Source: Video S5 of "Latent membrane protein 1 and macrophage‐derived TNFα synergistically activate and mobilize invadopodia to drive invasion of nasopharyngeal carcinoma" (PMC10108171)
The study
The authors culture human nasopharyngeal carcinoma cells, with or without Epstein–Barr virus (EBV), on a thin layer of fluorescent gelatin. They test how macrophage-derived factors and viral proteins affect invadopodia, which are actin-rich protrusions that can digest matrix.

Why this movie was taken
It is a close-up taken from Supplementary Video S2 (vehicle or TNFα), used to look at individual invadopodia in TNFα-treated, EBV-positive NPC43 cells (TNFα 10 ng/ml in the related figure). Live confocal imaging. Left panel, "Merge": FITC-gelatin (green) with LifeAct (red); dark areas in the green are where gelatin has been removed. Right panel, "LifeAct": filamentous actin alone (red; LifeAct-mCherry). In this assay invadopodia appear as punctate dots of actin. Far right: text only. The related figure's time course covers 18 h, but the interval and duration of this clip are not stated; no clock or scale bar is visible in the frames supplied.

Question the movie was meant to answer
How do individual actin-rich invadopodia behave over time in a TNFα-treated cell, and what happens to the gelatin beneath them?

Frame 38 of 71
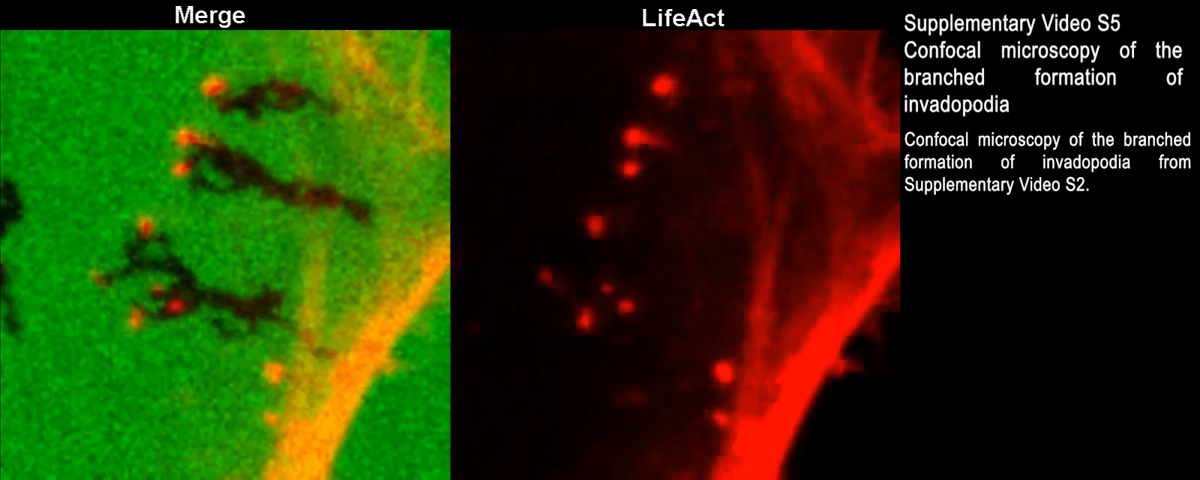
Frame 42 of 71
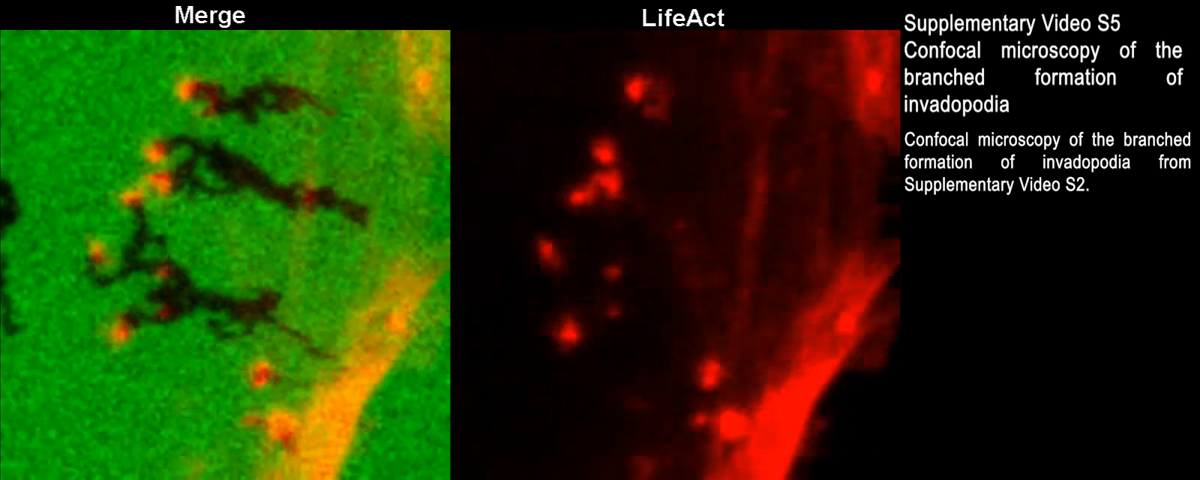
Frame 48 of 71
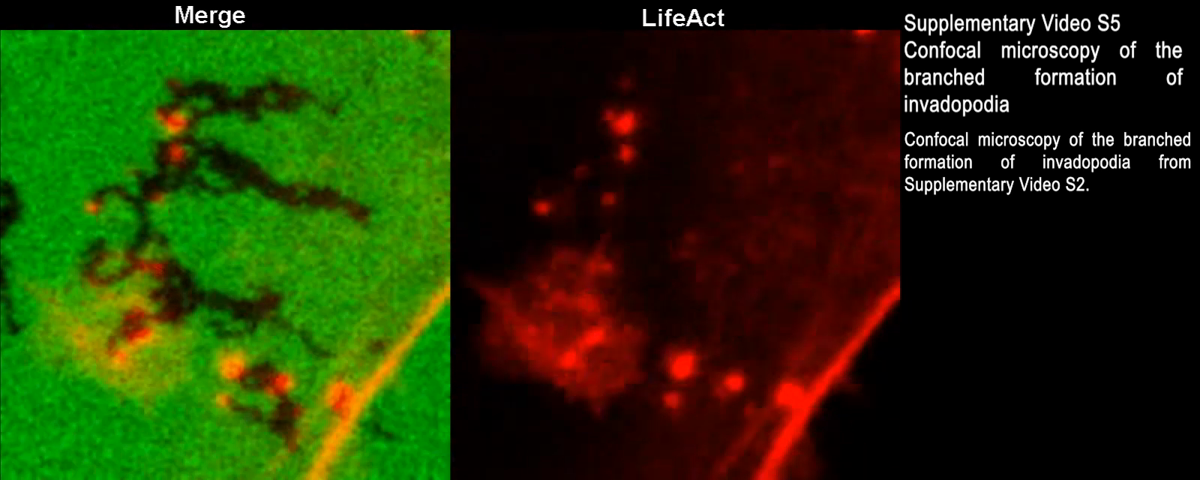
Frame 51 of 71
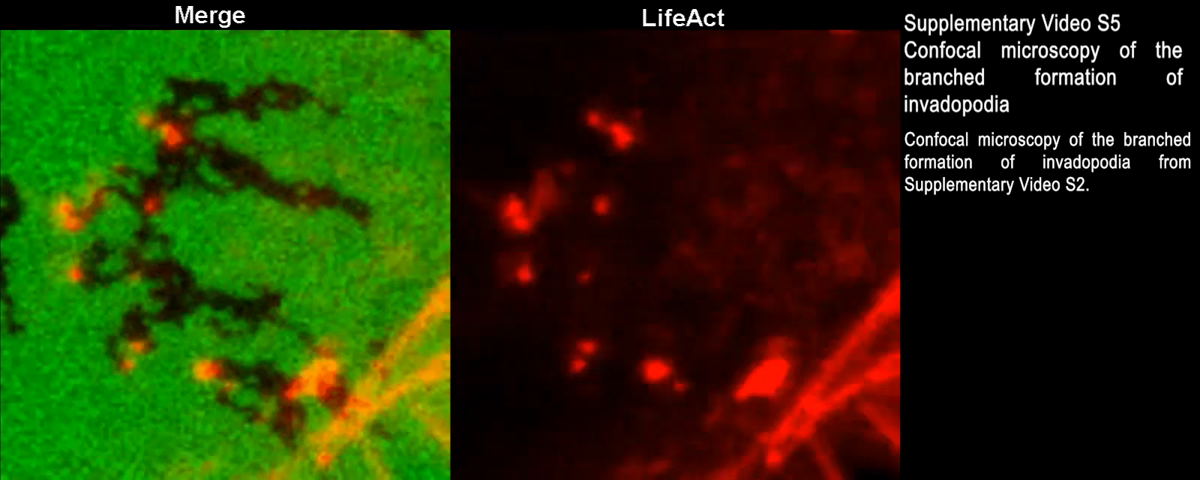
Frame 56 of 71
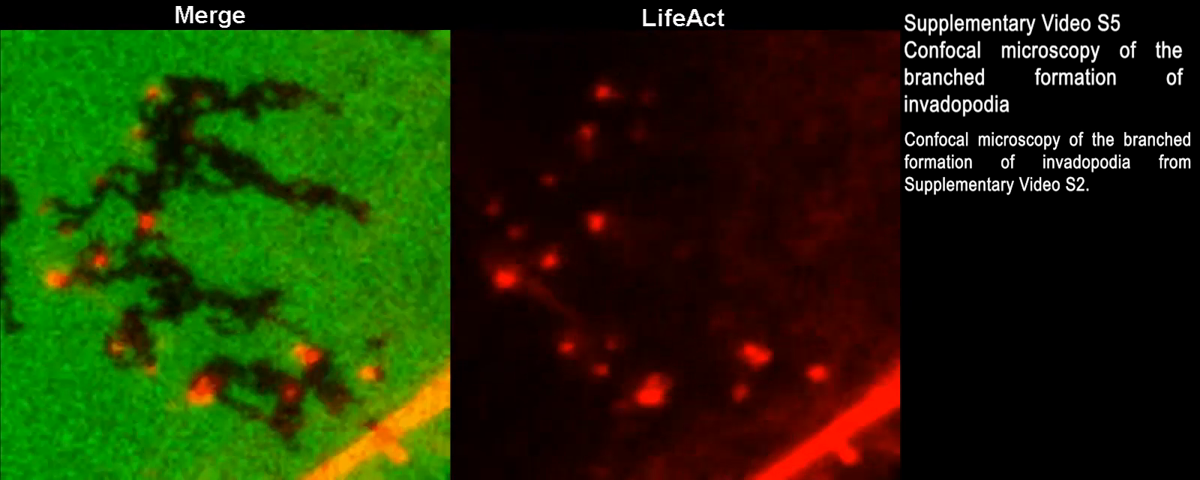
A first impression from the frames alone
Cores may steer away from matrix they have already digested. Seen: bright cores mostly sit at track tips facing intact gelatin, with the dark track behind. Tracks curl, meet and close into a ring around an intact island, with few clear crossings. Inference: removing the ligand behind the core could bias assembly forward, a burnt-bridge form of self-avoiding motion in which the invadopodium's own digestion steers it. This would explain persistence, branching into fresh matrix and space-filling tracks. Counter-evidence: a core over digested gelatin re-brightened by frame 48, and another reappeared at the end of the hooked track by frame 49.

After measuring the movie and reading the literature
Invadopodia often turn toward less-digested gelatin
In a close-up of one TNFα-treated cancer cell, moving invadopodia (matrix-digesting actin dots) turned toward the less-digested side in 52 of 69 uneven-gelatin steps, but a second close-up from the same recording did not clearly repeat this, old tracks were not clearly avoided, and whether digestion causes the turning was not tested.

Each invadopodium here is a spot of actin that wanders beneath a TNFα-treated nasopharyngeal carcinoma cell and erases the gelatin under it. The first reader suggested that this erasure steers it. No movie supplied blocks digestion, so cause cannot be tested. What can be tested is whether spots turn toward intact gelatin, and whether they keep off old tracks.

In this close-up they do turn. After removing duplicate frames I tracked 45 spots and compared each step with its mirror image about the last heading. Where the two sides differed in gelatin, spots took the more intact side in 52 of 69 one-frame steps and 54 of 81 two-frame steps. Unsteered simulated walkers gave about half. The effect survives with the previous turn and nearest neighbour in the model. Within the frames the reader named it was 71% and 63%, the latter compatible with chance.

Avoidance of old tracks is not shown. The bias fades with the age of the digestion, to 8/20 and 17/30 at 30 min; numbers are too small to call it zero. Nine of 45 spots re-entered tracks at least 30 min old. Crossings were not convincingly fewer than in randomised walks (p=0.065 and 0.205). The ring and hook therefore do not demonstrate self-avoidance.

Replication is poor. S4, another crop of the same recording, gave 17/32 and 20/31. The parent movie S2 agrees but is the same recording. S8b gave no usable test. The claim covers one clip of one cell region.

Two explanations stay open. Loss of ligand may push assembly forward, as proteolysis rectifies single MT1-MMP molecules on collagen (PMC3164694). Or a spot polarised from within, as the authors' lateral actin nucleation implies, leaves its pit on the flank it is already leaving. To separate them I looked only at digestion off the spot's own recorded path: S5 still favoured intact gelatin (6/8 and 19/29), S4 did not (7/14 and 10/17), and broken tracks blur what is "own". Spots on old digestion were dimmer and ended more often in S5 (8/27 against 23/264), but S4 and S8b did not show this.

The source paper shows this clip in Fig. 2C and measures displacement and lifespan; in what I read it does not test heading. The deciding experiment is to track spots with and without an MMP inhibitor, and near holes they did not make.

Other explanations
(a) Plain persistent random walk, no sensing. For: crossing and most space-filling statistics lie within it; S4. Against: S5 mirror test exceeds unsteered simulations. About 0.22.
(b) Internal polarity or lateral actin nucleation (the authors' model), the pit being a trace of motion. For: bias strongest for fresh digestion. Against, weakly: off-path digestion in S5 (6/8, 19/29). Not separable without an inhibitor. About 0.4.
(c) Alternating turns that mimic avoidance. For: intact side is usually opposite the last turn; in S4 (1-frame) turns alternate 0.69 without gelatin asymmetry. Against: in S5 they alternate 0.52 and 0.49, and intact side was chosen in 0.69 (n=13) and 0.70 (n=20) when it equalled the last turn. About 0.08.
(d) Core-core repulsion or detection exclusion. For: neighbour term is positive for 1-frame steps (S5 0.59, CI 0.17-1.09; S4 2.35, CI 0.86-3.78; a positive sign means turning toward the neighbour, which is not repulsion). Against: bias persists with no neighbour within 45 px (0.82, n=17; 0.65, n=23). About 0.08.
(e) Selective survival on intact gelatin. For: S5 end rate and dimness. Against: S4 shows no end-rate excess; cannot turn a continuing track; dim cores are easier to lose. Contributing, about 0.25.
(f) Drift, duplicate or display artefact. Against: duplicates removed, drift 3 px or less. About 0.05.

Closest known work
Nearest: PMC3164694 (opened, passages): the MT1-MMP extracellular moiety moves on collagen fibrils as a proteolysis-driven burnt-bridge ratchet; lost in the inactive mutant, reduced by GM6001. Same logic; differs in being single molecules on fibrils. Left as new: a measured heading bias of whole actin cores against local gelatin, in one clip.
PMC10108171 (opened, source): same cores and tracks; no steering analysis found.
PMC6814785 (opened, passages): MMP inhibition slows elongation and radial expansion of invadopodia on collagen without blocking assembly. Same: proteolysis aids advance; differs: fibre-bound, no avoidance of digested matrix.
PMC8257581 (opened, passages): whole cells self-attracted by their footprints; opposite sign, different scale.
PMC4103095 and PMC5979552 (not opened, abstracts): invadopodia dynamics analysis; osteoclast sealing zone.

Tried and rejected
First tracking run failed through a filter error; rerun in a check. Isotropic and empirical-turn comparisons favoured intact gelatin in S5 and mostly in S4, but partly reflect persistence. Step-order permutation raised area, but destroys persistence. Area against turn-sign-randomised walks was higher in S5 at r=7 px (p<0.005) but not at r=10 px (p=0.165), nor in S4 (p=0.305, 0.505).
Local occupancy/availability: S5 0.90 (0.49-1.22); S4 0.57 (0.27-0.94) with a permissive detector, stamped 0.71 against null 1.08 (0.27-2.24); S2 0.60 (0.51-0.70) but including lamella edges. None is used as evidence.
S2 with lamella excluded keeps bias for digestion 20 min old (0.84, n=31; 0.78, n=72), against the fading seen in S5; S2 is coarse and is the same recording.
S8b TNFα: digested occupancy came out 0.000 although cores visibly sit in dark halos, so that measurement failed. S8b LMP1+TNFα: 0.95 (0.57-1.44), end rate lower on old digestion (0.055 against 0.150), cores brighter there; opposite to S5's survival pattern. S8b LMP1: script error, no result.
Tests were several and uncorrected for multiplicity. Speeds left in pixels.

